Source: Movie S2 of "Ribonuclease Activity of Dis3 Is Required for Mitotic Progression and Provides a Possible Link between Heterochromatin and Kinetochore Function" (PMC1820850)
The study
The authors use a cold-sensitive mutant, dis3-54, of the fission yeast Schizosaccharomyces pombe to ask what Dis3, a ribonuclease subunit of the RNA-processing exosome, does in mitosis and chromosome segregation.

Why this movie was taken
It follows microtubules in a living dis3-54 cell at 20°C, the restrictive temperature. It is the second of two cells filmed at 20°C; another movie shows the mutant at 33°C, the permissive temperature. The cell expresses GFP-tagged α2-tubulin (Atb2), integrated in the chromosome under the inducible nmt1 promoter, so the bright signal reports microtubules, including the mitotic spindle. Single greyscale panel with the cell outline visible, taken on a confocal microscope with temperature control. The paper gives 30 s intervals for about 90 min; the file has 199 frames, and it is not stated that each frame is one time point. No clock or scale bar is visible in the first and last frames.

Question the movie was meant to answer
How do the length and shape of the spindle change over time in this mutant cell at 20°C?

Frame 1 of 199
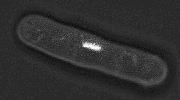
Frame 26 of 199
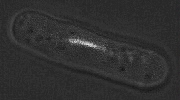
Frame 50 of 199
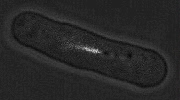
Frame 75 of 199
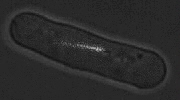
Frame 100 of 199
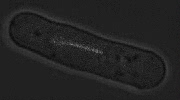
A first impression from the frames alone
The mobile pole switches, so the spindle first moves off-centre and later re-centres. Seen: until about frame 97 nearly all elongation comes from the pole away from the coarse granules, while the other pole stays roughly in place. That first pole then stops about 0.3 of the cell length from its end. From about frame 119 onward the granule-side pole moves instead. The spindle midpoint starts near the cell middle, is off-centre by roughly 6% of cell length around frames 91-97, and is back within about 2% by frame 199 (read from contact sheets, approximate). Established: midzone sliding alone only separates poles; how the displacement is shared depends on drag, obstacles or external pulling. Inference: one pole may meet an obstacle, perhaps the granule-rich cytoplasm or nuclear envelope resistance, so later movement goes to the other; or a weak centring force acts on one pole. The notes list the asymmetry but not the change in centring.

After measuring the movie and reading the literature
Lopsided spindle growth changes sides gradually, then collapse
In one arrested fission yeast cell the mitotic spindle first grows almost entirely at one pole, then equally at both, then only at the other, and falls apart before its midpoint returns to the cell centre, so the apparent re-centring is only partly a movement of a spindle.

No cause can be tested here: the movie is one focal plane of one cell, without pole, envelope or actin markers, and there is no wild-type movie at 20°C. What can be tested is where the poles go. I straightened all 199 frames along the cell axis and tracked poles and cell ends, with a threshold sweep and bootstrap intervals.

The coarse claim holds in this one cell. Up to frames 34-39 the pole away from the granules moves out 22.5 px and the other 3.3. Between frames 92-98 and 130-135, with the spindle still visible, the first moves 0.3 px and the other 7.0. The midpoint goes to 0.444 of cell length and back to about 0.47.

The details do not hold. Between those phases both poles move nearly equally (10 and 8.5 px, frames 54-98), so this is a gradual handover, not a switch at frame 119. Nor is the second pole still before then: it moves inward about 8 px in frames 37-58.

The full re-centring is not that of a spindle. The bar between the poles falls from 0.70 of peak to 0.21 by frames 128-135 and is indistinguishable from zero in all six blocks from frame 144 on. The last part of the return comes from the right one of two separate spots. The paper shows this cell as "cell 2" in Fig. 1C, with arrows on the collapsed spindle at 80 and 90 min, and says collapse is common after long arrest.

The other 20°C cell also grows one-sidedly and partly returns, midpoint 0.51 to 0.59 to 0.55. But it returns by shifting a spindle of nearly constant length, and it first grows toward granules. That speaks against a granule obstacle, while leaving a weak centring tendency possible. In the 33°C movie my detectors failed twice; by eye both poles move, so I do not count it as a control.

Off-centre mitotic nuclei in arrested fission yeast are known and actin-dependent (PMC7814194). Long pre-anaphase spindles can displace the nucleus (PMC6765184), and metaphase spindle collapse is known (PMC6826280). What remains as new is a handover of the growing pole in one cell. It could be drift in load sharing, changing tilt or weak centring. I rate it low: a real but gradual asymmetry, whose apparent completion is mostly a collapsed spindle.

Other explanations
1. First pole meets an obstacle. For: left pole stops at 0.30 while the right continues. Against: the other pole was already moving at a similar rate before the stop; granules lie on the side that keeps moving and the right spot ends among them; S1 grows toward granules. A different, unseen obstacle is untested. About 0.1.
2. Weak centring force. For: midpoint 0.444 to 0.467 with the bar present; S1 0.59 to 0.55. Against: small, incomplete, no resolved persistent astral microtubules. About 0.2.
3. Tilt, focus or drift. For: outline flips, left end shifts about 8 px. Against: 22 px early left movement exceeds it; ends stable to 1-2 px over frames 55-135. Changing tilt of one pole cannot be excluded in one plane. About 0.1.
4. Actin-driven displacement of the arrested nucleus, known in other mutants; overlaps with the best reading; untestable here. About 0.25 as contributor to the offset.
5. Late right spot carried by cytoplasm. Right granules move about 3.5 px outward (left ones up to 4 px the other way, noisy) against about 12 px for the spot in the same frames, so at most part of it.

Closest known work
Nearest: PMC7814194 (opened): several mitotic-arrest mutants move the nucleus off-centre through actin; about 44% of cut7-22 cells by >1 µm. Same: off-centre mitotic apparatus in arrest. Differs: other mutants, 36°C, nucleus tracked; no pole-by-pole handover or return in the parts read. Left as new: only the handover of the growing pole, in 1 cell. 
PMC6765184 (opened): over-long pre-anaphase spindles displace the undivided nucleus, perhaps by contact with the cortex; here the spindle does not reach the cell ends. 
PMC6826280 (opened): metaphase spindle collapse in a CLASP mutant; different gene. 
PMC2953530 (opened): spindle pole bodies separate without microtubules, and nuclear fission needs actin; there microtubules were removed by drug and sister separation was required. 
PMC1820850 (source, opened).

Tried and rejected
Half-maximum detection gives false left-pole retreats (about -11) in frames 70-80 when the left half is dim; lower thresholds restore -25 to -30. The left pole's retreat in frames 46-53 is likewise threshold-sensitive; only the right pole's inward movement is secure. The right edge at frames 114-119 (26-27.5) lies above its neighbours (24-25.5 at 122-126) and was treated as defocus; taken at face value it would put the recovery (0.47) earlier. Pole detection before frame 28 in S1 and in S3 (two attempts) failed. My first draft said there was no handover; the bootstrap in a check went against that, and it was withdrawn.

